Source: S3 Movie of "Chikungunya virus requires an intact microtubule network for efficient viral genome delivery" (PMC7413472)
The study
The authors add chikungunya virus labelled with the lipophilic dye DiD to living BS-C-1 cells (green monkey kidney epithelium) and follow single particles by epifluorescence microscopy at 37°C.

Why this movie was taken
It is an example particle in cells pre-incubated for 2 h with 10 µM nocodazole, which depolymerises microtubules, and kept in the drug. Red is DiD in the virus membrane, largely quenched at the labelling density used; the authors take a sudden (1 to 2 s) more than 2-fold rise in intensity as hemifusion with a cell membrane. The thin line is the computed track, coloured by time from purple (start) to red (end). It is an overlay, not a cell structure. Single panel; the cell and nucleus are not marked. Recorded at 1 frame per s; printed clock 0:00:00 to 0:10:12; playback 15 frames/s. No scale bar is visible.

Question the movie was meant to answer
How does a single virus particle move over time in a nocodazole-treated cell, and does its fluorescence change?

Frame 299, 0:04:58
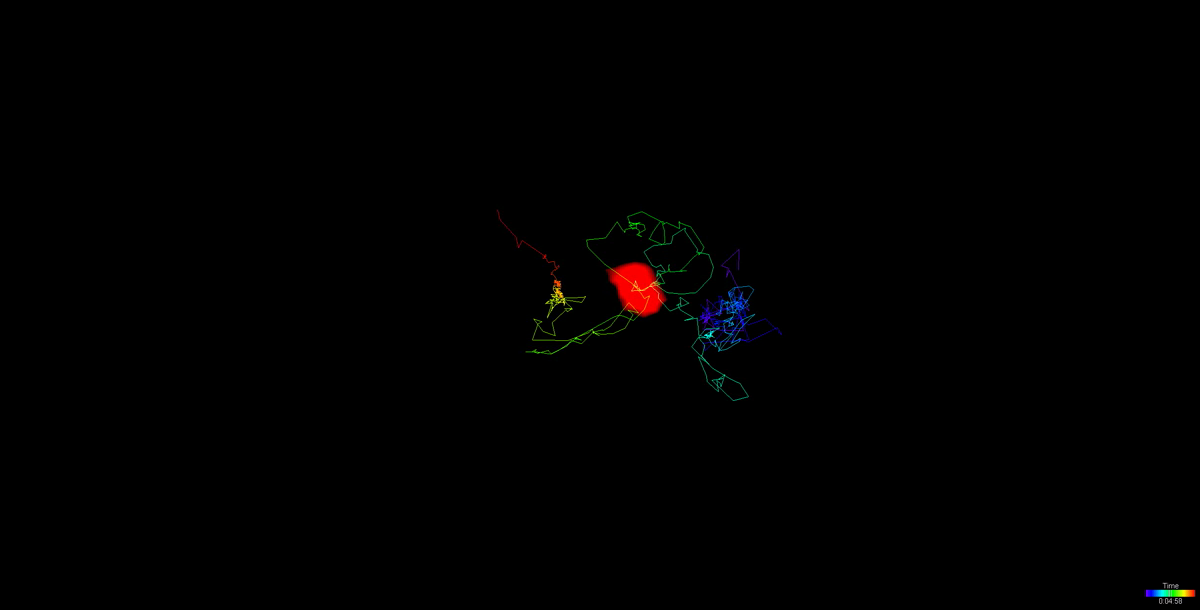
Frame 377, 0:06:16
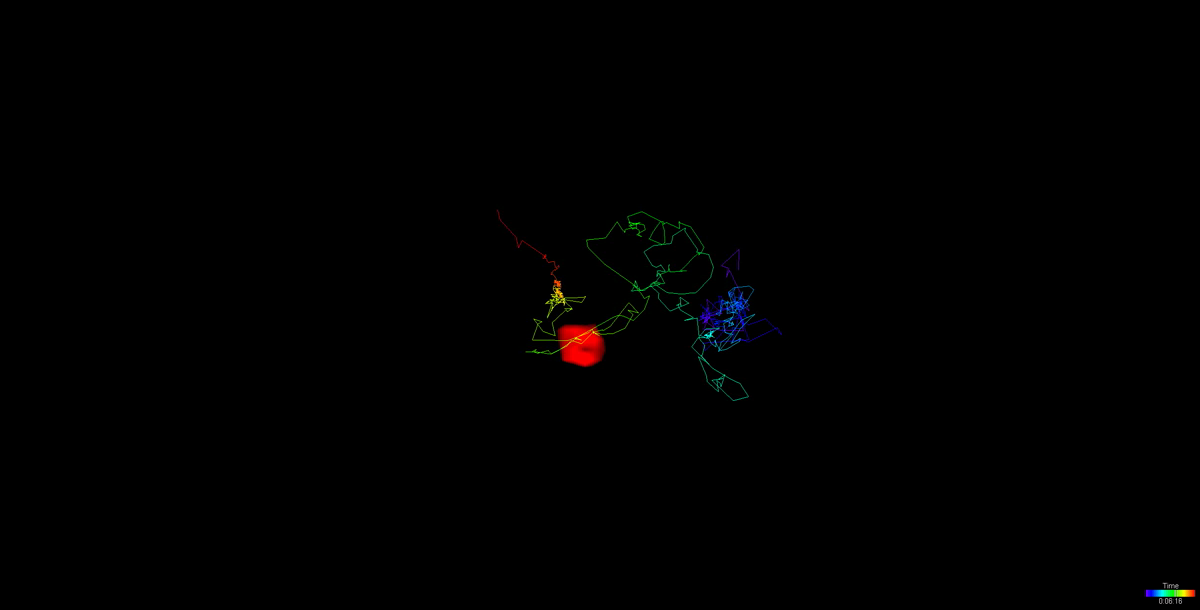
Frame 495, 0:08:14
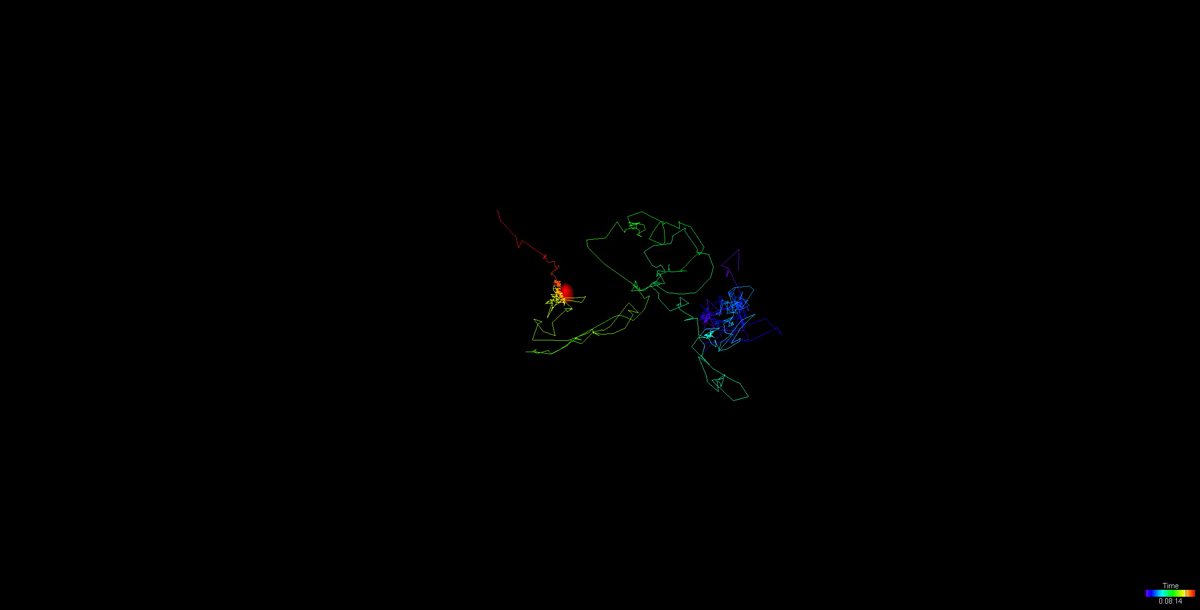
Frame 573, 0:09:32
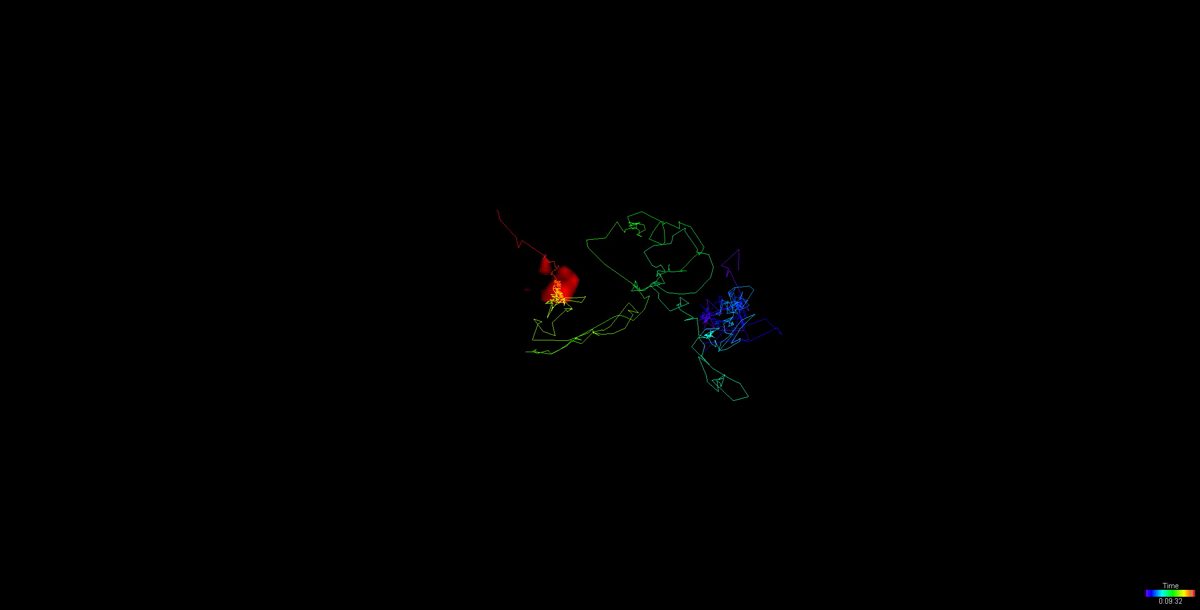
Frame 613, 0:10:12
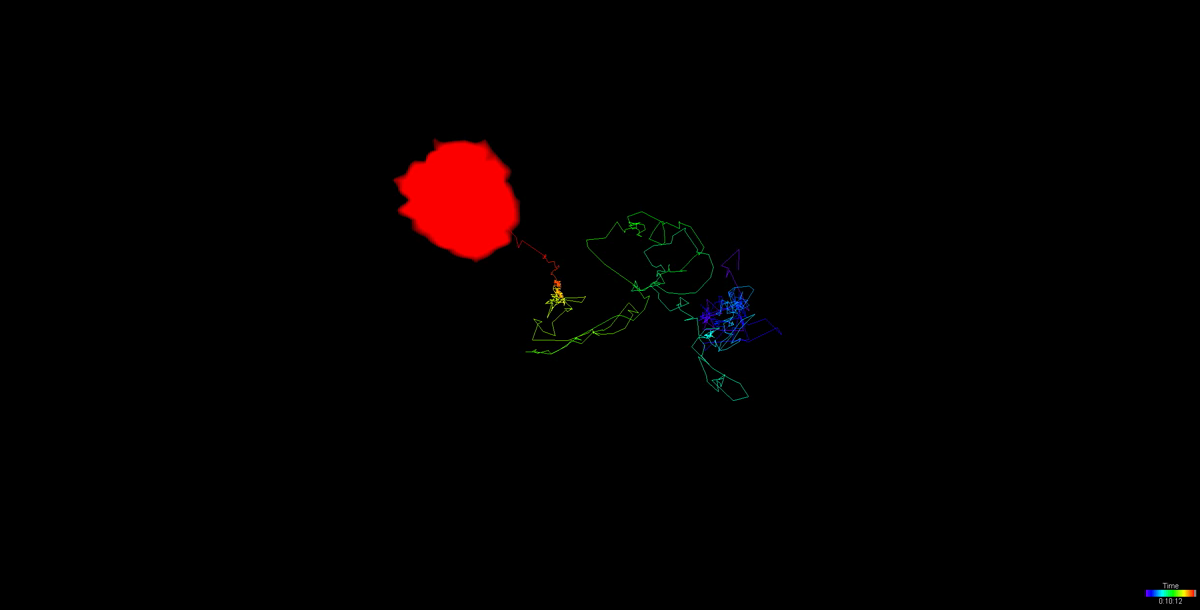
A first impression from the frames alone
Abrupt terminal DiD expansion in a nocodazole-treated cell, cut off by the field edge. Seen: after creeping out of the late knot, the particle ends as a saturated spot at the corner. The frame-by-frame notes place a sudden expansion between 10:08 and 10:10, still present at 10:12. This fits the study's hemifusion criterion, so fusion may still occur when most microtubules are gone. Caution: in the contact sheet the last spot is cut by two field edges. Its visible part is not larger than the starting spot; only its outline curvature suggests a wider one. The notes' roughly fourfold area therefore cannot be confirmed here, and area of a saturated spot is not intensity. The signal is also centred slightly past the track end, and only about 2 s follow. Hemifusion is the leading inference; a brighter particle entering at the edge is the main rival.

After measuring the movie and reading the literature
Virus flares with hemifusion despite lost microtubules
One chikungunya particle in a cell treated to dissolve its microtubules suddenly becomes at least five times brighter at the end of the recording, which fits its membrane merging with a cell membrane, and the source paper already describes and plots this kind of event in such cells.

What cannot be tested comes first: no movie with fusion blocked is available and the recording stops about 2 s after the rise, so the cause of the flare is inferred, not shown.

A dye-loaded virus is dim because DiD molecules in its membrane quench each other; when the virus membrane merges with a cell membrane the dye dilutes and the spot brightens. The question was whether the last frames of this nocodazole movie show such a flare, or only a spot clipped by an edge.

The flare is real. The edges belonged to the contact sheet; in the full frame the spot is whole. Overlay-subtracted red area goes from 2584 to 12127 px in the step to clock 10:10 and is 10860 px at 10:12; clipped intensity rises 5.3-fold. This is 3.17 times the largest earlier area, and the only event in the movie that doubles against previous, recent and starting levels. No second object lies more than 80 px away in any decoded frame.

All 3 of 3 other movies, two untreated and one nocodazole, end with the same kind of step. Against this, S1 and S2 also show brief earlier flares: S1 frame 69, 66 to 705 px, and S2 frames 277 and 355, 1385 to 4340 and 1283 to 4833 px, that do not last. A steep rise alone is therefore not proof of fusion. The terminal spots are 3 to 4 times larger than those flares, but in S3 only two frames, and in S2 one, show them. The abrupt dimming at frame 431 and slow regain leave focus as a rival. I put hemifusion or full fusion of this one particle at 0.88.

The paper already has it. It says hemifusion "could still be observed" after nocodazole, points to Fig 3A and gives S3 and S4 as movies. Particle VI in Fig 3A declines slowly, falls near 500 s, regains, then steps up near 680 s. My S3 trace, shifted by about 70 s to align, does the same, so S3 is very probably particle VI, though the text does not say so. Fig 3B finds no reduction in bulk fusion and Fig 3C places fusion of 34 nocodazole particles almost wholly at the periphery. S3 Fig shows the filaments lost in drug, and Fig 4 shows less genome reaching the cytosol, so the flare is not evidence of successful delivery.

The reader's inference is the paper's own conclusion. A slight brightening before the flare, in 2 of 4 movies, may be focus. Nothing new remains.

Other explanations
(1) Return to focus or a transient flare of the kind seen in S1 and S2, about 0.07: for, abrupt dimming at frame 431, slow regain from about frame 501, brief flares in 2 of 3 other movies, and only two frames after the rise; against, final area is 3.17 times the largest earlier value. (2) A brighter second particle, about 0.04: no object approaches and the tracked one does not remain separately, but a close out-of-focus particle cannot be excluded. (3) Display scaling, smoothing or splice artefact, about 0.01: the authors' separately quantified curve shows the step, assuming S3 is VI; last frames not duplicates.

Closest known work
PMC7413472 (source, opened): same event and condition, stated and plotted; nothing is left as new beyond a measured fold change on a clipped display. PMC2592694 (dengue single-particle tracking, opened, keyword passages only): same BS-C-1 cells and DiD dequenching as fusion read-out; different virus, and no passage with nocodazole was returned. PMC2900206 (CHIKV endocytosis, Bernard 2010, not opened, abstract opening only): inhibitor-based entry through Rab5 endosomes; the source's Discussion says it found nocodazole inhibits infection even after forced plasma-membrane fusion. PMC7872075 (PEDV on microtubules, not opened): abstract says microtubules and motors affect another virus's fusion and perinuclear accumulation. Hoornweg 2016, the CHIKV DiD method paper cited by the source, did not appear in my search.

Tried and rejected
Second particle (none found); repeated frames (none); edge clipping (none; the contact sheet was cropped). First view showed an empty corner because the contact-sheet origin was not the frame origin. First-pass areas in a check included overlay pixels and were replaced by a check. A pre-flare displacement as a special sign was dropped: 28 of 214 earlier steps were at least as large. A naive 2-fold rule was rejected as a detector: it fires 20, 13, 33 and 4 times in S3, S1, S2 and S4, many from near-zero levels.

